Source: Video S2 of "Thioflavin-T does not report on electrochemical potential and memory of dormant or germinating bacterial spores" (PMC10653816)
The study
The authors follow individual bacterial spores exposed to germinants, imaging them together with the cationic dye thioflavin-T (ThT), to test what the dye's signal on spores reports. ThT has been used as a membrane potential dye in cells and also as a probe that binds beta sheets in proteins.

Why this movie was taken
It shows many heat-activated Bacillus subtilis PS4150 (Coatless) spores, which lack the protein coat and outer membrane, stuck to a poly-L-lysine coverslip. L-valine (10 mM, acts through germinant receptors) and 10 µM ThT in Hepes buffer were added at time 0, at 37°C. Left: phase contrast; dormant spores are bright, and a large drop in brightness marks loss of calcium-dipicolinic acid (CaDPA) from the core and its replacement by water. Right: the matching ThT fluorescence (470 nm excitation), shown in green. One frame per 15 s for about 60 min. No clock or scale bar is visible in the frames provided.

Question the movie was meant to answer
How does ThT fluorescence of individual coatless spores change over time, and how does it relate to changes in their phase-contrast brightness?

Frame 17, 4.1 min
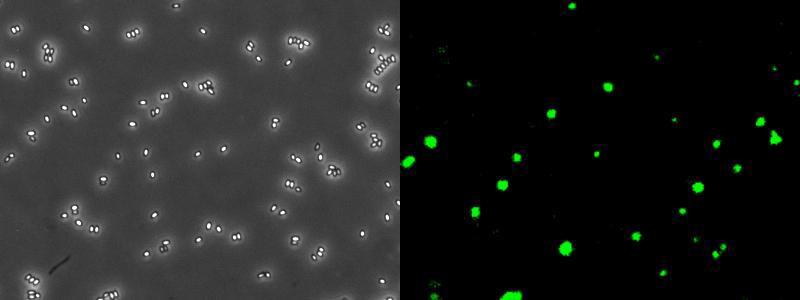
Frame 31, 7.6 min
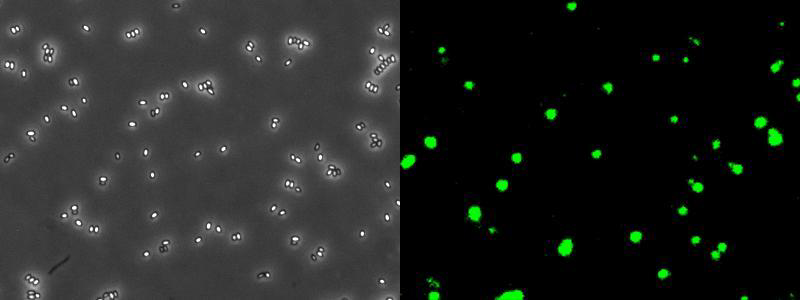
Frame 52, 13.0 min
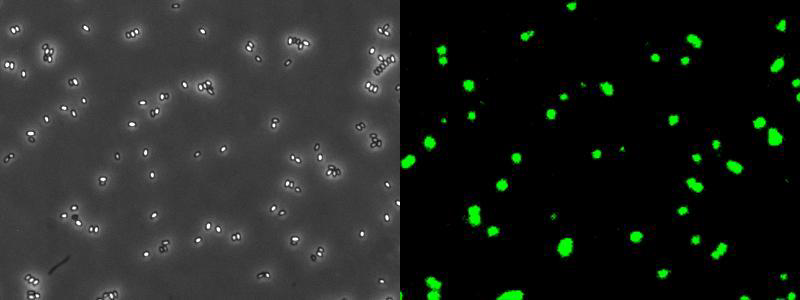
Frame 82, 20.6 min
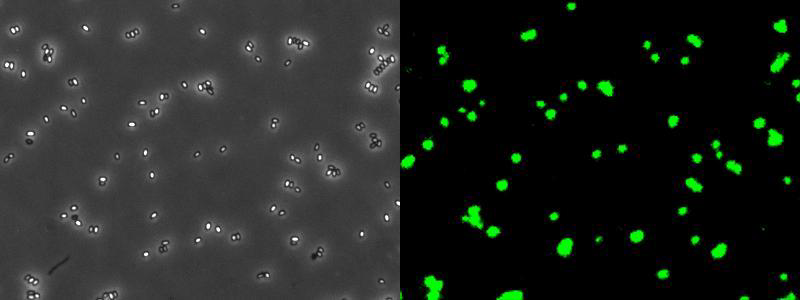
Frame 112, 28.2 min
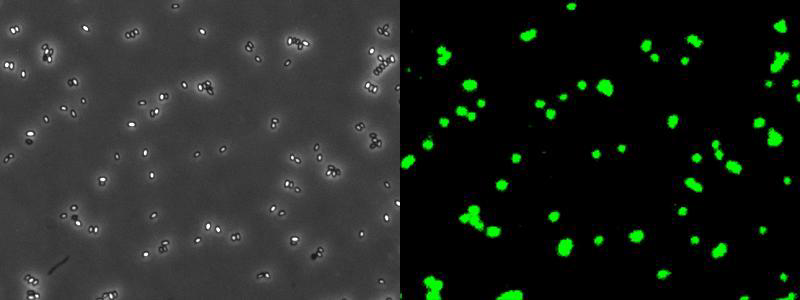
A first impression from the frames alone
ThT rises on phase-bright spores and usually stops rising as CaDPA leaves, in early and late responders alike. Seen: isolated spores go from almost no ThT to near-maximal signal while still phase-bright, then lose brightness in about two minutes, with little further ThT gain. This holds for spores starting at about 2 min and at about 32 min. Established: core brightness loss reports CaDPA release. Inference: ThT reports a progressive pre-release state (ion movement and potential, or opening of binding sites in inner layers) that ends at release. If so, it would be an early sign of commitment in a spore without coat or outer membrane. Display saturation could create part of the apparent plateau.

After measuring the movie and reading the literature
Dye enters coatless spores as their cores empty
In single bacterial spores without a coat, the dye brightens while the spore is already slowly losing the brightness that marks its core contents and levels off by the end of that loss, as the paper's own figure shows, so it gives no clear advance warning of release.

What this movie cannot test comes first: no germinant withdrawal, ionophore clamp, mutant, Raman or confocal data go with it, so why ThT rises and where it sits are inferred.

What is seen is the timing in 18 single coatless spores. ThT rises while a spore loses phase brightness and levels off by the end of that loss. The rise is steeper before the end than after in 18/18, and ThT is at least 0.95 of its plateau at the end in 15/18. Pixels that never clip also level off in 16/18. Three spores levelled more than 3 min early. So the first reader's plateau is real.

The claim that the rise comes before release does not hold as a rule. A spore looks bright until its last fall partly because its centre is clipped. Integrated brightness declines gradually and then steeply, and at the start of the steep part median ThT is 0.58; only 5/18 had at least 0.8. At 10% ThT, phase had fallen by about 5% or more of its final change in 18/18. Onset order was tested three ways. ThT came first by at least a minute in 1/18, 0/18 and 1/18, and phase first in 5, 12 and 13; the fitted phase onsets are noisy, so the firm result is only that ThT does not consistently lead. Three single spores that stayed bright gained no ThT, and the apparent exceptions were touching pairs.

The same measure does find a true early rise in the wild-type movie: onset within 1.3-5.1 min in 30/30, regardless of release time (rho 0.04). In coatless spores onset follows release time (rho 0.92, one pair included).

The simplest reading is that ThT gains access or binding sites as CaDPA leaves and water enters. Against a strict link, ThT is at 0.70 when half the phase loss has occurred, even in never-clipped pixels. A potential change alongside slow leakage is not excluded.

The source paper states that the coatless increase starts at T lag and plots it in Fig 2D, where both signals turn together and ThT levels at about T release. The image of Fig S3 could not be displayed. Berberine was already shown to enter germinating spores from the start of slow CaDPA leakage and to stop soon after T release. What is left is a count over 18 spores, of little new interest.

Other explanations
1. ThT reports a pre-release state that forecasts commitment: about 8%. For: 5/18 had at least 0.8 of ThT before the steep part, and ThT was first by at least 1 min in 1/18 in two of three onset tests (a different spore each time). Against: 0/18 in the third test; phase had already fallen in 18/18 at 10% ThT. The deciding test, withdrawing germinant after the rise, cannot be run.
2. Potential or ion efflux running alongside slow CaDPA leakage: about 10%. This movie neither supports nor excludes it.
3. Clipping creates the plateau: about 2%. Never-clipped pixels level off in 16/18. Clipping does inflate the mid-event ThT lead.
4. Drift, focus or bleaching: rejected. Drift is about 1 px, non-responders vary by 7% or less and the rises are asynchronous.
5. Touching pairs mistaken for one spore: true for seven objects, all left out of the counts.

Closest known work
PMC10653816 (opened; source, nearest): same strain and experiment, one spore plotted in Fig 2D and several, by legend, in Fig S3. Left over here: the alignment of 18 spores and the share of ThT gained before the steep part.

PMC4670213 (passages opened): berberine in germinating B. subtilis spores. Uptake was minimal before T1 (start of slow CaDPA leakage), significant from T1 to T release and stopped soon after, measured by Raman, DIC and fluorescence; slow release covers 15-30% of CaDPA. Same: dye entry spans slow and rapid release and ends with it. Differs: dye, spores not described as coatless in the passages read, and a further rise after T lysis. The same passages cite work in which Syto 16 enters only when rapid release is almost complete, so timing depends on the dye.

PMC3772816 (searched for leakage terms, no match). PMC5661016 and PMC13637824 seen in search only. Kikuchi et al., Science 2022: known only through the source paper.

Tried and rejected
Looked for single spores with ThT that stay bright: candidates 19 and 25, and spore 1 (the strongest ThT-first case by threshold, 6.6 min), are touching pairs. Spore 3 was also a pair. Onset order was tested three ways; the fitted method suggests phase leads by minutes but is unreliable, because several fits sit at the search limit. Early against late responders: ThT at the steep-drop start is unrelated to release time (rho 0.06), and the onset-to-end interval is longer in later spores (rho 0.61, p 0.004), both with pairs 1 and 3 included. A first isolation filter let in neighbours and clipped traces and was replaced.

